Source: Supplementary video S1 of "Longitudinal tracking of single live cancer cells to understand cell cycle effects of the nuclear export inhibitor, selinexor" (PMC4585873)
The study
The authors follow single living HT1080 human fibrosarcoma cells by time-lapse microscopy to relate cell cycle stage to the fate of cells given cell cycle drugs or the nuclear export inhibitor selinexor.

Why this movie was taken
It is part of the basic characterisation of the reporter line, with no drug added. Cells stably express the two FUCCI probes: mKO2-hCdt1 (red), a reporter of G1-phase, and mAG-hGeminin (green), a reporter of S-phase, G2-phase and mitosis; both together (orange to yellow) are read as early S-phase. Fluorescence is overlaid on phase-contrast (grey). Single panel, with the cell of interest in the centre of the field at the start; neighbouring cells can also be in view. One frame every 10 min, with elapsed hours printed at lower left (0 h to 16 h). No scale bar is visible in the frames checked.

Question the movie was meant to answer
How do the shape and the red and green signals of an untreated cell change over time, and when?

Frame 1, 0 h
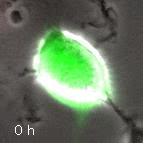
This HT1080 fibrosarcoma cell carries a readout of two ubiquitin ligases that act at opposite times in the cycle. From other work, APC/C destroys the geminin probe from late mitosis through G1, while SCF-Skp2 destroys the Cdt1 probe once S-phase begins (PMC10958192). mKO2-hCdt1 therefore builds up in G1, mAG-hGeminin builds up from S-phase to mitosis, and the two overlap briefly at the G1/S transition. With no drug present, the movie asks when one unperturbed cell switches between these states and how its shape changes as it does.

The cell is now past G1, with APC/C evidently not clearing geminin: mAG-hGeminin is strong and no Cdt1 probe is evident. It is probably in early mitosis, as the authors' legend for this movie states, because its body is compact and thick enough to produce a bright phase halo, as expected when a cell loosens its adhesions and raises cortical tension to round up. It is still oval and tapers into a thin process, so rounding looks incomplete. The geminin signal fills most of the cell body, which could mean that the nuclear envelope has broken down and released the probe. However, out-of-focus glow from a thick cell could look the same, and no condensed chromosomes or metaphase plate can be made out, so this frame alone does not prove mitotic entry.

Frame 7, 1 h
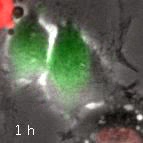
The cell has completed mitosis and divided into two daughters, which are already spreading. It first finished rounding, becoming almost spherical over about 20 to 30 min. It then pinched in the middle within one 10 min step, as expected when an actomyosin ring contracts after anaphase onset. By 50 min there were two bodies, and by 1 h both are lower and broader, with a bright cleft between them and weaker halos elsewhere, so they are probably rebuilding adhesions. Abscission cannot be judged. This timing supports the earlier suggestion that the cell was entering mitosis at 0 h, though chromosomes were never resolved.

Both daughters keep mAG-hGeminin, but much more weakly. APC/C-driven destruction at mitotic exit probably explains much of this, although flattening also thins the light path. Neither yet shows mKO2-hCdt1, so they are in the reporter's gap between late mitosis and visible G1. An adjacent, spread neighbour with strong Cdt1 probe shows what established G1 looks like.

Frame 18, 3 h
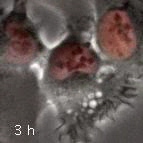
Both daughters have entered G1. APC/C, still active after mitosis, is probably finishing off mAG-hGeminin, which is faint by about 1.5 h and almost gone by 1 h 50 min. The Cdt1 probe becomes faintly detectable at about 2 h and is clear in both nuclei by 2 h 40 min. With SCF-Skp2 activity low, newly made mKO2-hCdt1 can accumulate, and the short dark gap reflects synthesis and fluorophore maturation. The probe now fills sharply bounded nuclei, so import across a rebuilt envelope is working; its dark gaps are probably nucleoli.

The sisters match in reporter timing but not in shape. The central daughter quickly extends a broad, ruffled front, and phase-bright vesicles behind it are probably macropinosomes. Its sister, which had begun to spread at 1 h, draws back into a compact, strongly haloed dome by about 1 h 50 min and flattens again only after 2 h 20 min. Re-adhesion can therefore reverse in early G1 and is not locked to the cell cycle switch.

A neighbour's Cdt1-positive nucleus now looks more orange, possibly from geminin appearing at S-phase entry.

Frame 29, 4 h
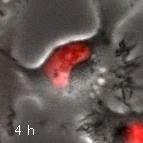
The central daughter is moving deeper into G1: mKO2-hCdt1 rises steadily in its nucleus while no geminin probe returns. Continued synthesis with little SCF-Skp2 destruction explains this best. The nucleus narrows into a bean, but its outline area hardly changes and the probe summed over it grows by more than half in the last hour, so probe is being added and not merely concentrated.

The cell also polarises as a migrating cell. Its ruffling front swings round toward one side, while at the opposite side a thin tail between two cell-free gaps withdraws around the start of hour 4, leaving a smooth, curved rear margin. The nucleus, pressed close to that rear, bends from a dome into a kidney shape. Its hollow faces a granular area, probably holding the centrosome and Golgi; actomyosin contraction at the rear may be squeezing it. Phase-bright vesicles persist behind the ruffles, as expected of macropinocytosis.

The orange neighbour turns yellow-green as it leaves view, strengthening the case that it entered S-phase: geminin accumulates while Cdt1 probe falls. The sister has also left view.

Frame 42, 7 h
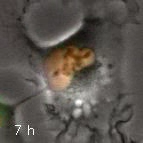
The daughter reaches the G1/S transition: mAG-hGeminin appears while mKO2-hCdt1 is still present. Geminin probe starts to rise in the nucleus between about 5 h 30 min and 6 h, while Cdt1 probe sits on a plateau, and by 7 h both probes are obvious in the nucleus. APC/C-Cdh1 has probably been switched off, in other cells by CDK2 and Emi1, so geminin probe now survives and is imported. Cdt1 probe stops climbing at about 5 h and begins to fall from about 6 h 20 min, reaching roughly two-thirds of its plateau by 7 h, so its destruction is already under way. Visible geminin thus returns roughly 5 h after division, although DNA synthesis itself is not shown.

Migration continues through the switch. Ruffles turn toward a new side, with vesicles collecting behind them, while the nucleus stays near the smooth rear, still indented and becoming more lobed at one end.

A Cdt1-positive neighbour slides past, leaving a thin strand that is probably a retraction fibre. Geminin also appears in its cytoplasm, suggesting a similarly timed transition; whether it is the sister is unclear.

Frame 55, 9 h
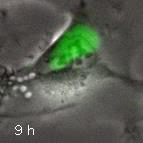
The daughter moves from the G1/S overlap into S-phase as mKO2-hCdt1 is destroyed while mAG-hGeminin keeps building up. Its nucleus holds a mixture of both probes at 7 h 20 min, only a minor share of Cdt1 probe by 7 h 40 min, and none evident by 8 h 10 min. Cdt1 probe built up over hours but falls from its plateau to nothing in just under two, most of it in the last hour, as expected when SCF-Skp2 destruction overtakes synthesis. The detectable overlap lasted roughly 2 h. Geminin then brightens to 9 h, consistent with APC/C-Cdh1 staying off; the nuclear area hardly changes while its total signal more than doubles from 7 h 20 min, so probe is accumulating.

The nucleus rounds out, then elongates and swings by about 65 degrees to lie along a straight, bright margin. This margin borders a smooth, rimmed area that opens after 8 h 20 min and is probably a cell-free gap like the earlier ones, so tension in the cell's own free edge may be shaping the nucleus. Its hollow still faces the granular, probably centrosomal area. Ruffling fades nearby around 8 h 30 min, and by 9 h ruffles with rows of probable macropinosomes lie to one side, suggesting a new front, although cell boundaries there are unclear.

Neighbours with only Cdt1 or only geminin probe show that the population is asynchronous.

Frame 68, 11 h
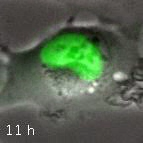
The daughter is still in the geminin-only part of the cycle. Its nucleus brightens overall with mAG-hGeminin and shows no Cdt1 probe, as expected while APC/C-Cdh1 stays off and SCF-Skp2 keeps destroying Cdt1. Brightness pauses around 10 h as the nucleus broadens to roughly one and a half times its area, yet total nuclear signal about doubles, so geminin probe is accumulating. Replication could contribute to nuclear growth, but so could flattening, and this reporter cannot separate S-phase from G2. A faint geminin haze now also fills the cytoplasm, perhaps because more probe is being made there before import. Darker nuclear patches are probably nucleoli.

As the margin beside the probable cell-free gap swings round before 10 h, the nucleus turns back with it and flattens against it. Between about 10 h and 10 h 20 min ruffles enter the gap from its far side and close it, the bright margin fades, and the nucleus domes outward. This sequence suggests that tension in the free edge had been flattening the nucleus, though flattening of the whole cell could contribute. Its hollow still faces the granular area. Probable macropinosomes gather near that area and become fewer, consistent with inward transport and shrinkage, while strong ruffles shift to the opposite flank from 9 h, so the front has probably moved again.

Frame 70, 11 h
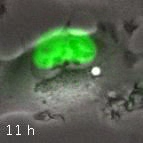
The daughter stays in the geminin-only S/G2 stretch. mAG-hGeminin is strong and brightens a little further, by about a tenth, with no Cdt1 probe evident, as expected if APC/C-Cdh1 is still off over these 20 min. The reporter has no marker for the S/G2 boundary, and the cell remains spread, with no sign of mitotic rounding.

What changes is nuclear orientation. The nucleus turns by about 25 degrees in two steps, continuing a rotation that began around 11 h, so its low lobe swings up level with the other end and it becomes a more even bean with its hollow still toward the granular, probably centrosomal area. Its nucleolus-like patches swing from a diagonal to a level row, so the turn looks real. Microtubule motors or actomyosin flow could drive it. The apparent contact with the margin and the pale gap opposite are misleading, because the geminin signal now overlaps the edge halo and sits offset from the nucleus seen in phase.

Ruffling persists on the same flank. A single very phase-bright sphere appears near the nucleus, probably a macropinosome that moved inward or grew by fusion, but its origin cannot be followed at this frame rate.

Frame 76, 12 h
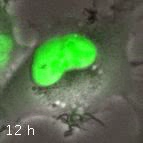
The daughter is still in S/G2 and keeps accumulating geminin probe: mAG-hGeminin brightens in its slightly larger nucleus and as a faint cytoplasmic haze, with no Cdt1 probe evident. APC/C-Cdh1 therefore probably remains off. The nucleolus-like patches lose contrast mainly after 12 h 20 min, but near-saturated signal could hide them, so this is not evidence of prophase. The cell stays flat, with a sharply bounded nucleus and no rounding.

Its motility reorganises. From about 12 h the formerly smooth margin beside the nucleus ruffles, and cytoplasm then spreads beyond it, so the nucleus no longer lies at a smooth rear. Ruffles also persist on the opposite side but vanish from the flank, leaving two opposed active edges. Small phase-bright vesicles appear behind both, while the earlier bright sphere fades over about 30 min, as a shrinking macropinosome would.

The nucleus keeps turning the same way but more slowly, by some 15 degrees more by about 12 h 10 min, and then holds its angle. The end that had been high before the rotation is now the low lobe, so the nucleus has swung by roughly 60 degrees since about 11 h. Its hollow still faces the granular area, which suggests that nucleus and probable centrosome hold their relation while the nucleus turns.

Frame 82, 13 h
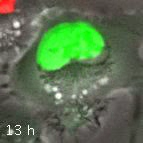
The daughter remains in S/G2. mAG-hGeminin still fills its nucleus with no Cdt1 probe evident, as expected while APC/C-Cdh1 stays off, but near-saturated signal would hide further accumulation. Dark spots, probably nucleoli, reappear at 13 h 30 min, and the nucleus stays sharply bounded in a flat cell, so there is no sign of mitotic entry.

Fluid uptake is more conspicuous. A large phase-bright sphere appears near the nucleus at 13 h 10 min, and by 13 h 40 min many smaller vesicles form an arc around the granular, probably centrosomal area. They lie behind persistent ruffles on the side the nuclear hollow faces, consistent with macropinosomes moving inward along microtubules, though fusion or shrinkage cannot be tracked.

The ruffles on the opposite side drift away and by 13 h 20 min lie among the vesicles of an arriving cell, whose Cdt1-positive nucleus then enters view. Some may have been that neighbour's, weakening my earlier two-front interpretation.

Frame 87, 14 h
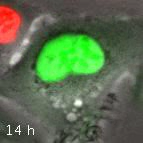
The daughter is still in S/G2 about 13.5 h after division, with APC/C-Cdh1 probably still off. mAG-hGeminin fills a sharply bounded nucleus with no Cdt1 probe evident, though near-saturated signal would hide a further rise. The cell remains flat, without the compact, haloed body seen at 0 h, and nuclear texture varies too much between frames to indicate chromosome condensation.

Its edges keep remodelling. Folded ruffles change shape every 10 min on the side the nuclear hollow faces, fanning widely at 14 h and then drawing into a narrower strip. Beside them a smooth, probably cell-free area cuts deeper toward the nucleus, as expected if the margin withdraws between adhesions. The nucleus also shifts from the opposite margin toward the granular area, perhaps following cytoskeletal forces.

The arc of vesicles thins by about 14 h, then two larger spheres stand out at 14 h 30 min, consistent with macropinosome turnover. Where the Cdt1-positive neighbour arrives, the border brightens into a ridge by 14 h 30 min, probably ruffles folding up at contact.

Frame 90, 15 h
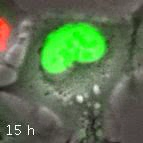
The daughter remains in S/G2 about 14 h after division, with APC/C-Cdh1 probably still off. mAG-hGeminin fills a sharply bounded nucleus, no Cdt1 probe is evident, and the cell stays flat. The patches, probably nucleoli, persist within near-saturated signal, so there is still no evidence of mitotic entry.

The nucleus moves back toward the margin it had just left, widening the granular area, and its hollow sharpens by 15 h. This reversal suggests shifting cytoskeletal forces rather than steady repositioning.

The ruffled edge branches widely about 10 min into the interval, then narrows to a strip between two smooth, probably cell-free areas. By 15 h small vesicles line this strip, probably new macropinosomes closing from its ruffles. Larger bright spheres still lie further in, but their arrangement changes too much to track individual ones.

The Cdt1-positive neighbour draws away and its border ridge withdraws with it. Retreat after contact resembles contact inhibition of locomotion, though ordinary wandering would look the same.

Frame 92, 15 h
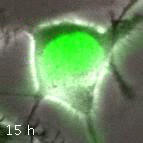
The daughter is entering mitosis, about 14.5 h after its own birth and between 9 and 10 h after geminin probe returned. The switch is abrupt. At 15 h 10 min its nucleus is still sharply bounded and notched, although the smooth cell-free areas are closing in and the ruffled strip is shrinking. One 10 min step later the body is compact, with a bright halo, as expected when CDK1-cyclin B activity loosens adhesions and RhoA-driven actomyosin raises cortical tension. Thin strands left at its corners are probably retraction fibres, and ruffles and bright vesicles are no longer evident.

mAG-hGeminin now spreads through much of the cytoplasm, and the nuclear notch and nucleolus-like patches disappear. Nuclear envelope breakdown probably released the probe, but one steep, dome-shaped edge remains, so release may be incomplete, and glow from the thicker cell could contribute. Strong geminin signal means APC/C has not yet begun clearing it. Chromosomes remain unresolved. The resemblance to 0 h strengthens that cell's early-mitotic reading.

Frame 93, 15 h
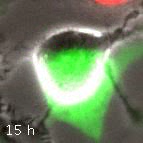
The daughter is now well into mitotic rounding. Its tapered corners draw in, the lower body becomes a smooth cup, and the halo thickens sharply, as expected of a taller cell under rising actomyosin tension. Dark strands toward neighbours probably remain as retraction fibres, which in other cells help anchor and orient mitosis. No cleavage furrow is visible.

mAG-hGeminin no longer forms the steep dome seen in the previous frame but fills a broad, fairly even area. This strengthens the case that the nuclear envelope has broken down and the probe has mixed with the cytoplasm. The persisting bright signal suggests that APC/C has not yet destroyed much of it, consistent with a stage before anaphase, though chromosomes remain unresolved. Signal extends beyond the halo as a wedge, while the opposite side of the cell lacks it. This probably reflects an offset between channels, or movement between exposures, rather than polarised geminin; thin cytoplasm left at the old corner could contribute.

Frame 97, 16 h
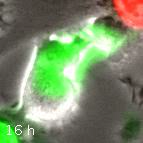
The daughter passes from a stable rounded stage into what is probably anaphase and early cytokinesis. From 15 h 40 min to 15 h 50 min it stays compact and strongly haloed with an undivided body, as expected while the spindle attaches and aligns chromosomes. At 16 h it stretches toward the Cdt1-positive neighbour, and one 10 min step later it has a large body, a smaller lobe beside that neighbour, and an indented, phase-bright region between them. Spindle elongation and actomyosin ring contraction could explain this, and the timing resembles the first division. However, the lobes are uneven and no separating cleft or chromosomes are resolved, so asymmetric bulging or squeezing between neighbours remains possible.

mAG-hGeminin stays bright and shared through both lobes, with no Cdt1 probe evident, so any APC/C-driven loss is not yet visible.

The earlier geminin wedge disappears, and the mismatch with phase later changes direction, favouring movement between exposures over a fixed channel offset.

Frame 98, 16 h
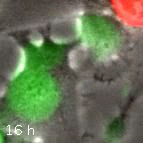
The daughter has now divided, completing one cycle about 15.5 h after its own birth. Two separate cell bodies lie where the unevenly lobed cell was, so the earlier indentation was cytokinesis rather than bulging or squeezing between neighbours. A broad gap separates them, but a thin midbody bridge would not be resolved, so abscission cannot be judged.

Both new cells are already re-adhering. The thick mitotic halo is gone, and the daughter farther from the Cdt1-positive neighbour reaches out thin cytoplasm toward dark, probably ruffling tips. Smooth arcs lie between these arms, as expected where a contractile margin is strung between new adhesions around cell-free gaps.

mAG-hGeminin falls from near saturation to a dimmer, grainy signal in both cells, probably as APC/C destroys it, although flattening also thins the light path. The brighter rounded zone in the farther cell could be thicker cytoplasm or a reforming nucleus. No Cdt1 probe is evident, matching the reporter gap after the first division.

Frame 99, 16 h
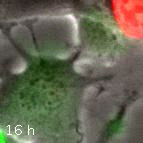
Both new daughters are flattening as they leave mitosis, and their mAG-hGeminin keeps falling. The signal is now a thin, diffuse haze with no Cdt1 probe evident. Spreading thins the light path, but it should leave a cell's total signal about the same. In the daughter near the Cdt1-positive neighbour the total roughly halves within 10 min while its visible outline hardly grows, so APC/C destruction probably dominates. The first division's daughters dimmed similarly before their Cdt1 probe appeared.

The daughter farther from the Cdt1-positive neighbour spreads broadly away from its arms, and its bright rounded zone disappears. That zone was therefore more likely thick cytoplasm than a reforming nucleus. Small dark granules, probably organelles or vesicles, now show through the flattened body. Its arms lengthen and thin to strands as the cell-free gaps between them deepen. Their tips stay attached while the body draws back, so they now resemble retraction fibres more than advancing protrusions.

The other daughter also loses its compact shape beside the neighbour. A short dark strand lies between the sisters, but whether it is a midbody bridge or another fibre is unclear.

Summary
APC/C destroys geminin probe from late mitosis through G1, and SCF-Skp2 destroys Cdt1 probe from S-phase, so two opposing ligases set this HT1080 cell's signals (known from other work, PMC10958192). The mother is compact and geminin-bright at 0 h, rounds up, and divides by 50 min. Its daughters flatten as geminin probe fades, almost gone by 1 h 50 min, though one sister briefly rounds up again, and Cdt1 probe appears at about 2 h. The tracked daughter then migrates through G1 as Cdt1 probe accumulates to a plateau at about 5 h. Geminin probe returns at about 6 h, Cdt1 probe falls from about 6 h 20 min, the two overlap for roughly 2 h, and geminin is alone by 8 h 10 min. During the geminin-only stretch, probably S-phase and then G2, geminin brightens, the nucleus enlarges, and the cell stays flat and ruffling until 15 h 10 min. It then rounds abruptly, geminin probe spreads through the cytoplasm, probably after nuclear envelope breakdown, and two daughters form at about 16 h 20 min. They flatten and dim, closing a cycle of about 15.5 h.

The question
The movie answers it clearly for one cell's reporter order and shape. The cell is compact or round and geminin-bright at mitosis (0 h, 15 h 20 min to 16 h), then flat and dim after division (1 h, end of 16 h). It is flat and Cdt1-positive in G1 (about 2 to 6 h), double-positive at G1/S (about 6 to 8 h), and flat and geminin-bright afterwards (8 h 10 min to 15 h 10 min). Shape therefore marks mitosis but hardly separates G1 from S/G2. The answer is partial for exact phases: the probes do not mark S/G2, chromosomes are unresolved, saturation hides late geminin changes, and the final daughters are not followed to Cdt1 return. One lineage cannot show variability.

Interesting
First, probable macropinosomes gather behind ruffles through interphase (7 h, 12 h) but are not evident once the cell rounds. Mitosis may suspend fluid uptake, although HT1080's NRAS mutation could drive it in interphase. I am fairly confident of the vesicles, less so of the shutdown, because the halo and geminin signal could hide them. Pulses of fluorescent dextran at each stage, with EIPA as inhibitor, would test this.

Second, the nucleus stays indented toward a granular area from about 4 h until mitosis for most of the time, although it swings back and forth by about 60 degrees, for example between 11 h and 12 h. The centrosome and Golgi, with motor or actomyosin forces, may maintain the hollow, and tension in a free edge beside a gap may flatten the opposite face. The shape and turning are clear, the cause a guess. Centrosome and Golgi markers, with brief dynein or myosin II inhibition, would test it.

Third, the first two sisters match in reporter timing, but one spreads early while the other starts to spread, rounds up again by about 1 h 50 min, and flattens only after 2 h 20 min. Re-adhesion may be set locally, perhaps by retraction fibres or neighbours, rather than by APC/C. One pair is weak evidence; many pairs on micropatterned adhesive substrates, with an adhesion marker, would test it.

